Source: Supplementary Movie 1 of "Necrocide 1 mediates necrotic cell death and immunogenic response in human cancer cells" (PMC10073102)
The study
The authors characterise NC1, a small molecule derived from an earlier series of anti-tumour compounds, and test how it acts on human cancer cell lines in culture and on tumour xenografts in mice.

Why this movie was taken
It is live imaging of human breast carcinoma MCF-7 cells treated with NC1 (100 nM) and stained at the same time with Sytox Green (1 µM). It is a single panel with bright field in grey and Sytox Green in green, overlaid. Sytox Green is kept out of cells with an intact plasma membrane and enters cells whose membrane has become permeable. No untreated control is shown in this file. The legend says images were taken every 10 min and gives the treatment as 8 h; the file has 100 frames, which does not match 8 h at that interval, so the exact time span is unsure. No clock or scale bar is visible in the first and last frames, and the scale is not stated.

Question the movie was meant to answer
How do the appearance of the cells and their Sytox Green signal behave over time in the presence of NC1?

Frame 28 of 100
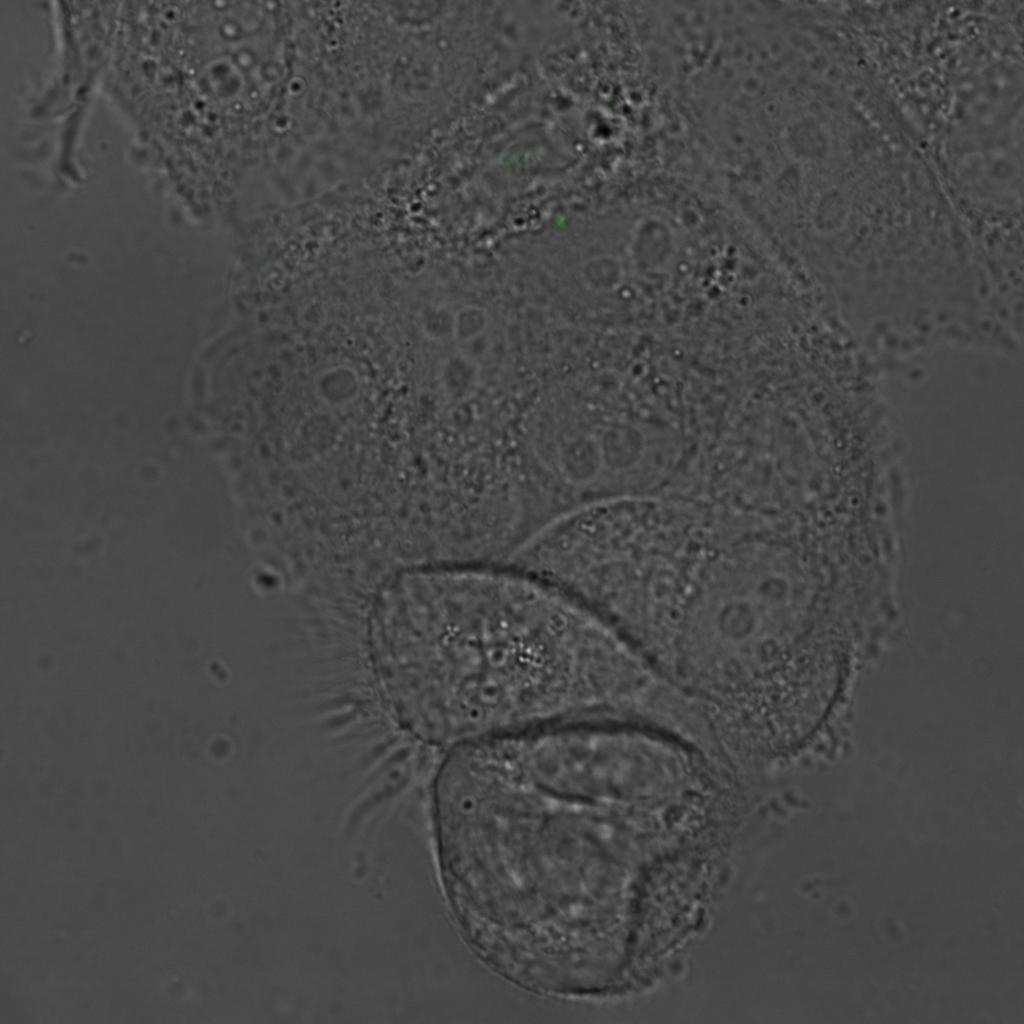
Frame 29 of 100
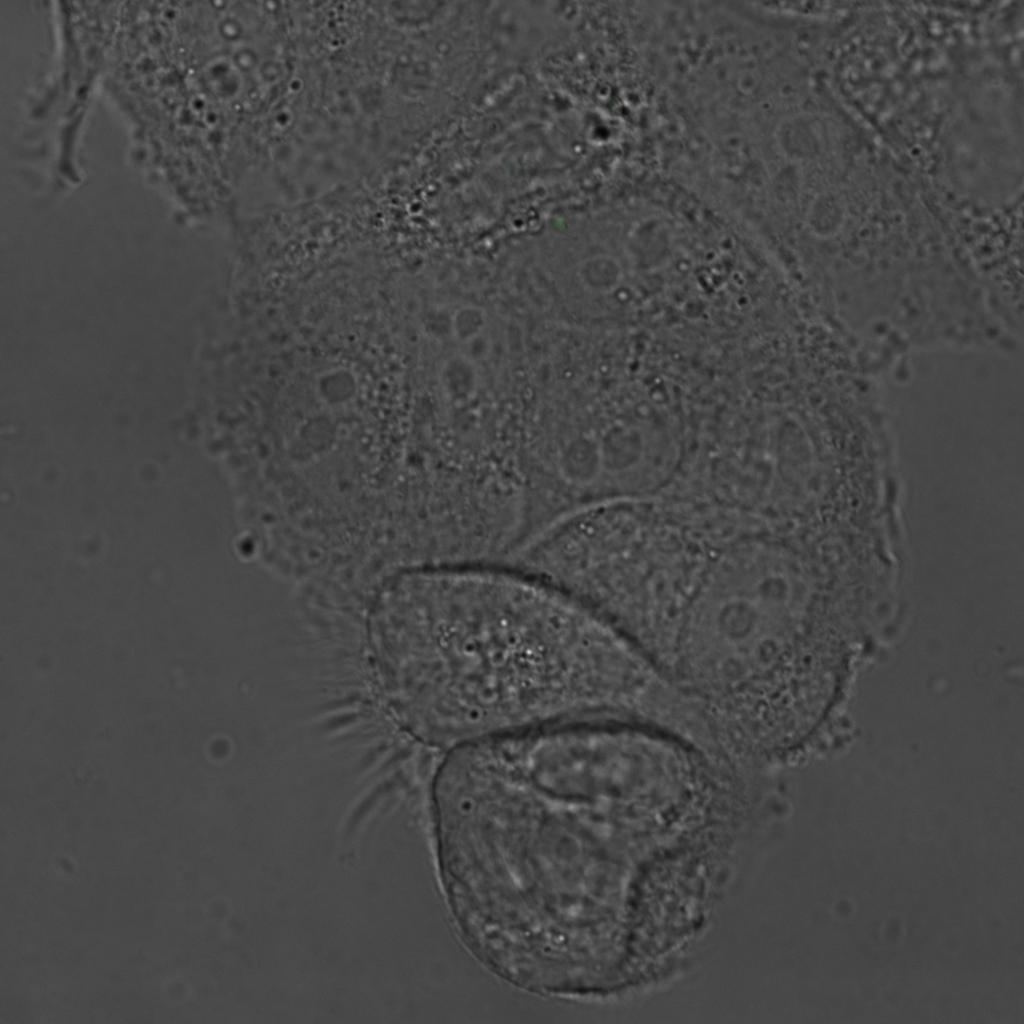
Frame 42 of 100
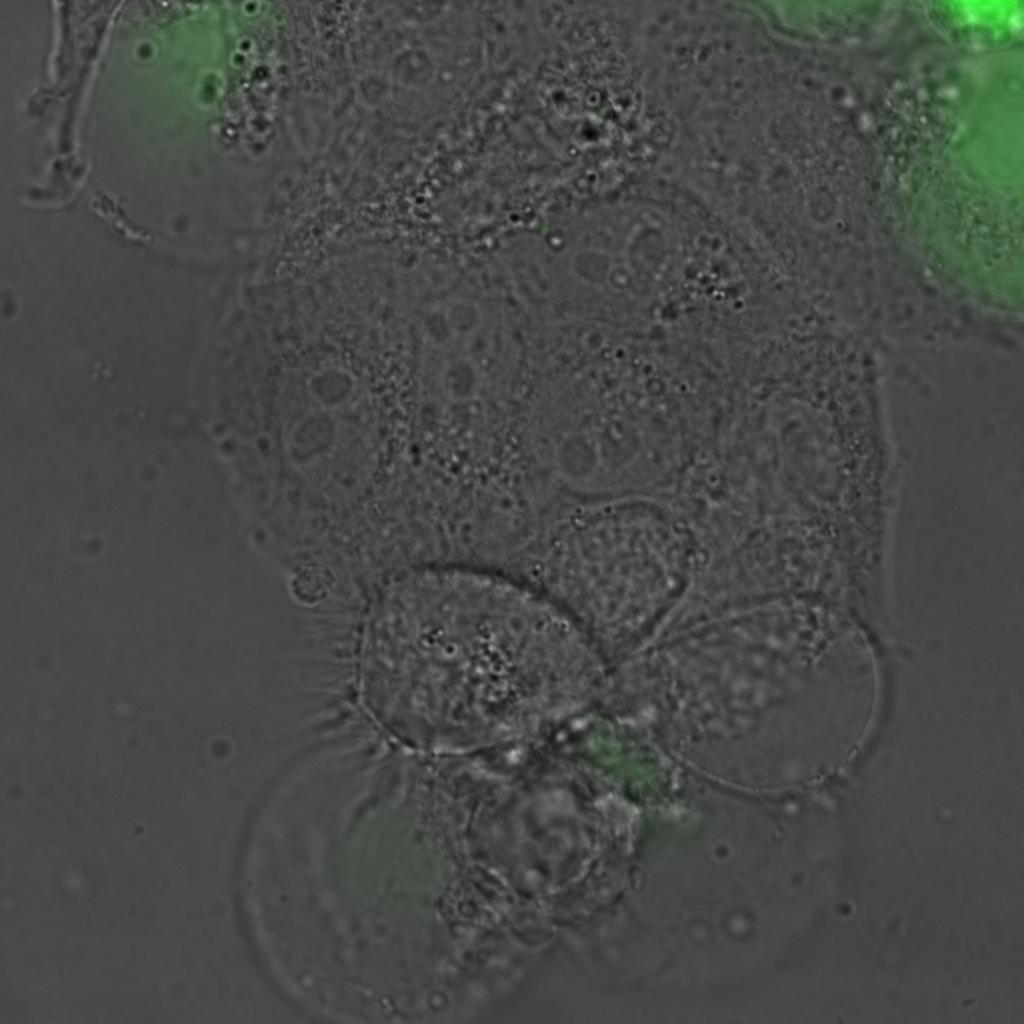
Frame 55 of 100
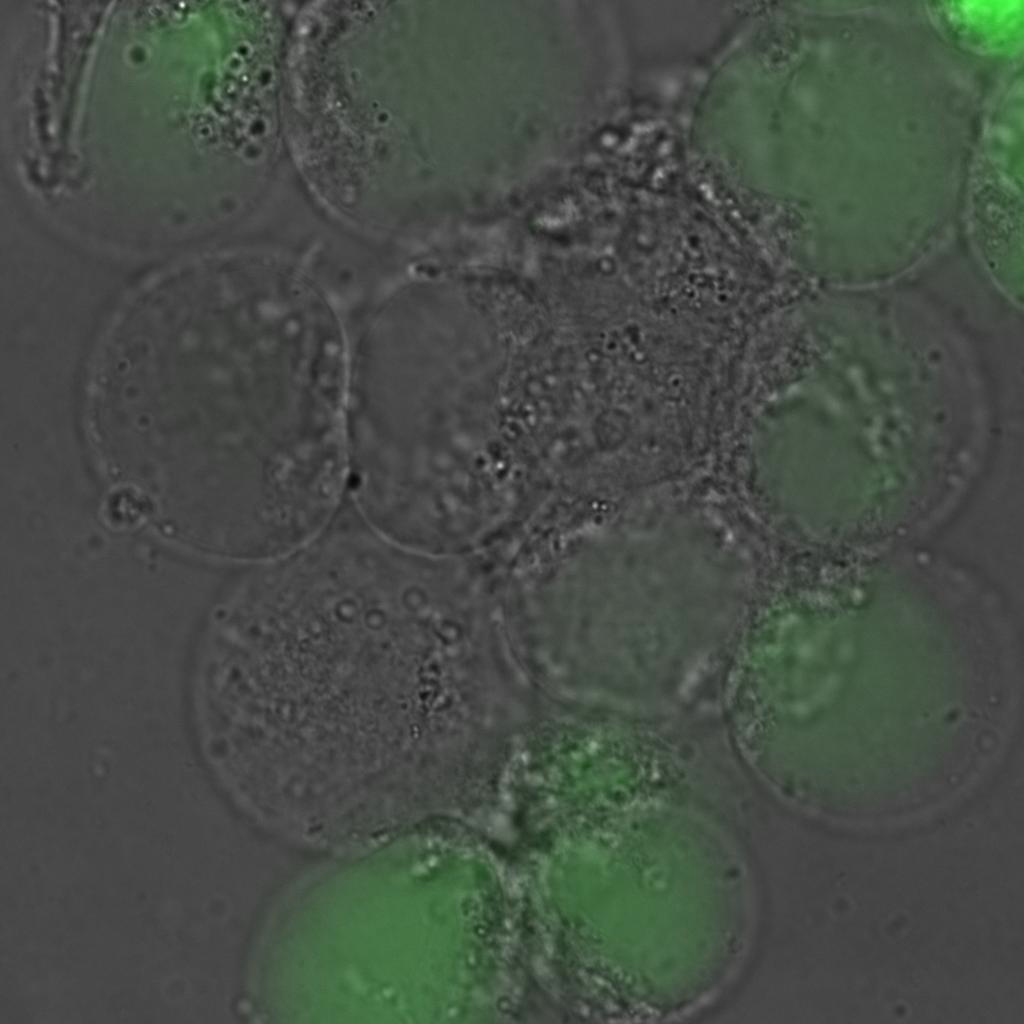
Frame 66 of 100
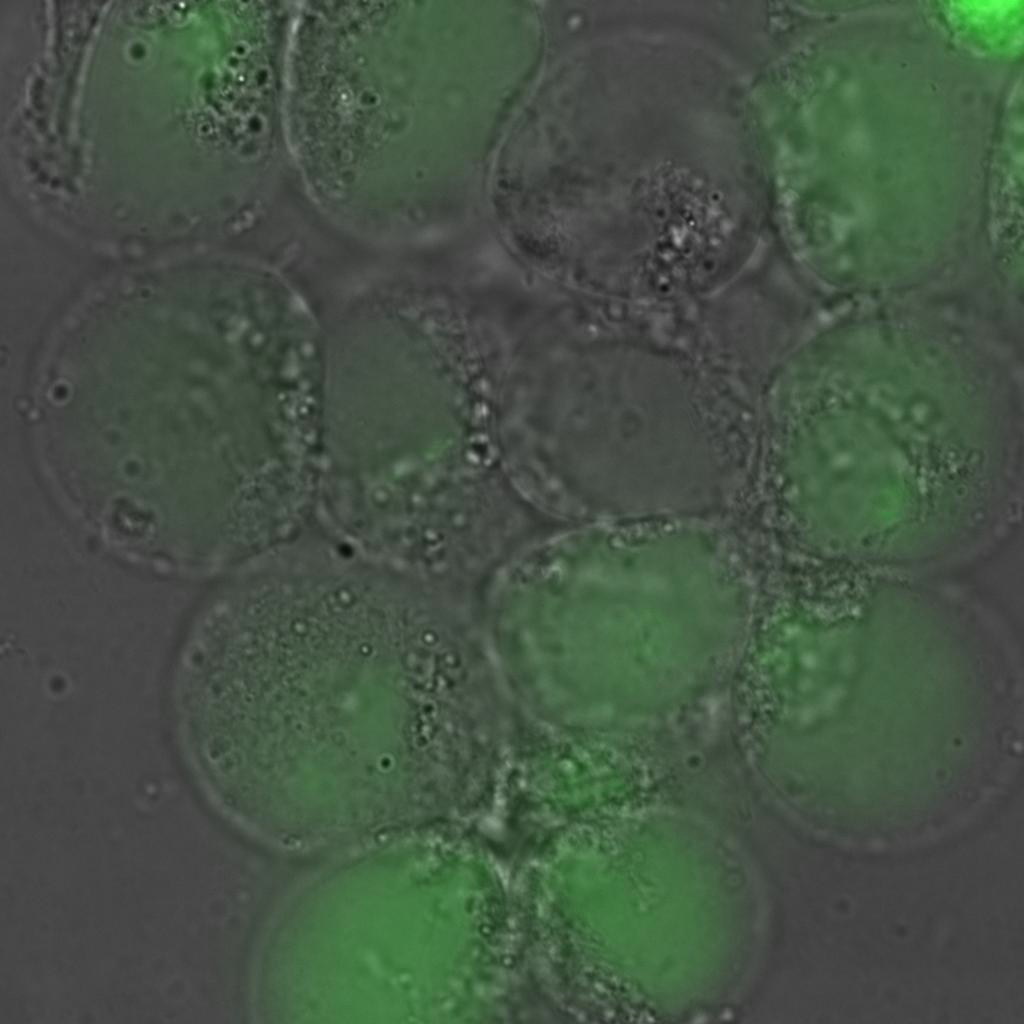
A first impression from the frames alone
Cells tighten and acquire a pebbled, beaded surface just before they inflate into smooth domes. Seen: by frames 46-49 the fibre-bearing cell is a tight round body with a finely beaded dark rim, and its small neighbour has a regular pebbled texture. At frame 51 the neighbour is a smooth, clear dome, while the fibre-bearing cell is still beaded and has small round blebs outside its free edge. By frame 54 it too has inflated and the beading is gone. Both still exclude Sytox, or nearly so, when they inflate. Known: contracted cells store surplus membrane in folds, microvilli and small blebs. Inference: contraction may load a membrane reservoir that then unfolds, so the cell inflates greatly before it tears. That would make rounding a preparatory step of this death and help explain the delay before dye entry. Rival: the texture is organelles crowded in a thicker cell and then diluted or defocused on swelling.

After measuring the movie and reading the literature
One rounded cell's beaded rim smooths when ballooning
In a drug-treated breast cancer cell cluster, 1 of 11 cells rounds up with a beaded edge and small blebs before ballooning into a smooth dome, while seven others balloon from a flat state without that step.

The tests that would decide this reading cannot be run: no membrane, actin or myosin label, no inhibitor and no second movie. The comparison that can be made inside the movie goes against it.

NC1 makes MCF-7 cells swell into clear domes that later admit Sytox Green. The first reader proposed that cells contract, gather a beaded store of folded membrane, and so inflate far before tearing.

What is seen. The full sequence occurs in 1 of 11 cells followed. The fibre-bearing cell becomes nearly circular over f41-49, its edge beading strengthens, blebs appear at f51-52, and it is a smooth dome by f53. Rim modulation is 6.3 at f1, 8.0 at f40, 12.1 at f49 and 2.5 at f56; projected area stays at 37.6-39.4 thousand px2 from f20 to f49. So it rounds without shrinking, and beading grows rather than starts. The neighbour's pebbling is about constant from f20 to f49 and only disappears on inflation. Neither cell shows dye at inflation, within a clipped green channel.

Comparison. Seven of 11 cells inflate from a flat state. Four of their domes were measured at 258-290 px, against 303 and 258 px for the fibre cell and neighbour. Inflation-to-dye delay is 3-5 frames in three rounded cells and 3-8 in four flat ones (inflation by eye). Rounding is thus not needed for a large dome and does not visibly lengthen the delay. The numbers are small.

Evidence the other way. The beaded cell makes the largest measured dome. The right cell's edge pulls taut for a frame or two before inflating, although smoothly (5.4, 2 beads), and the top elongated cell gains a dark rim at f61-63. A short tightening may be commoner than full rounding. Interior cells have no free edge to score.

Explanation, inferred. A loosely attached cell, freed as neighbours balloon at f37-42, shows its surface folds and blebs more clearly and loses them on swelling. The neighbour's pebbling is more simply crowded organelles.

Literature. The source describes only ballooning and states rupture without preceding blebbing; its stills of this experiment, Supplementary Fig. 3A, could not be opened. Unfolding of surface folds in swelling cells, surplus surface on rounded cells, NC1 acting through TRPM4 and stress fibres opposing rupture in ErSO-treated MCF-7 cells are known.

Verdict. A partly correct description, mainly of one cell; the preparatory-step reading is not supported.

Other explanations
1) Contraction loads a membrane reservoir as a preparatory step (about 12%). For: beading peaks just before inflation; treated as a sphere, f51 to f56 gives about 1.75-fold surface and 2.3-fold volume, beyond lipid stretch (established knowledge); brief edge tightening in the right and top elongated cells. Against: 7 of 11 cells inflate without rounding; no area loss in the beaded cell; no longer delay to dye in rounded cells; no rise in the neighbour's pebbling. The deciding inhibitor test is not available for NC1.
2) Organelles crowded, then diluted or defocused (about 75% for the neighbour's pebbling, about 20% for the fibre cell's rim). For: flat cells lose texture alike; pebbling is stable for 30 frames. Against, for the rim: modulation lies at the edge and blebs protrude outside it at f51.
3) The f51-52 blebs are the first stage of swelling (about 50%, compatible with the best explanation). For: the f52 crescent is followed by the dome at f53; blebbing is known in TRPM4 oncosis (PMC11322923). Against: seen in one cell for 1-2 frames.
4) Focus or compression artefact (about 5%). Against: flat bystander patches keep their texture in the same frames.

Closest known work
Nearest: PMC3909012 (opened, passages): glioblastoma cells with folds and microvilli swell in hypotonic medium by unfolding, with whole-cell capacitance unchanged. Same: folded surface supplies area for swelling. Differs: capacitance on hypotonically swollen cells, no drug-induced death.
PMC4807848 (opened, passages): rounding leaves a several-fold excess of surface stored in bleb-like protrusions. Differs: not necrosis.
PMC12613929 (opened, passages): in MCF-7 cells treated with ErSO, which swells cells through TRPM4, stress fibres oppose rupture; blebbistatin or Y-27632 increases killing of FGD3-knockout cells. Close to the reader's proposed test, but the passages read give no inflation-to-dye interval.
PMC11322923 (opened, passages): Acetalax and bisacodyl cause TRPM4-linked swelling and blebbing.
PMC13448252 (opened, passages): NC1 opens human TRPM4; sodium entry and balloon-like swelling.
PMC8293990 (opened, passages): swelling and blebbing in pyroptotic astrocytes.
Left as new: only the sequence beaded rim, blebs, smooth dome in one NC1-treated cell.

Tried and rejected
Automatic rim tracing: the path left the true edge in early frames; replaced by hand-placed traces, which are subjective. Its lower tip-cell values (2.5-4.4) are therefore not compared with the fibre cell; the hand trace gives 4.8-5.6. Moving the tip trace about 10 px changed it to 6.2 at f34, so differences of 1 unit mean little. Autocorrelation of bead spacing: weak, no period claimed. Large Sytox boxes picked up neighbours' glow; small boxes used. Top-right dye delay not used: contaminated by a bright neighbour. Top-left cell cropped and granular, not counted; the second cell at the tip overlaps others and was not counted. No scale, so sizes are in pixels.

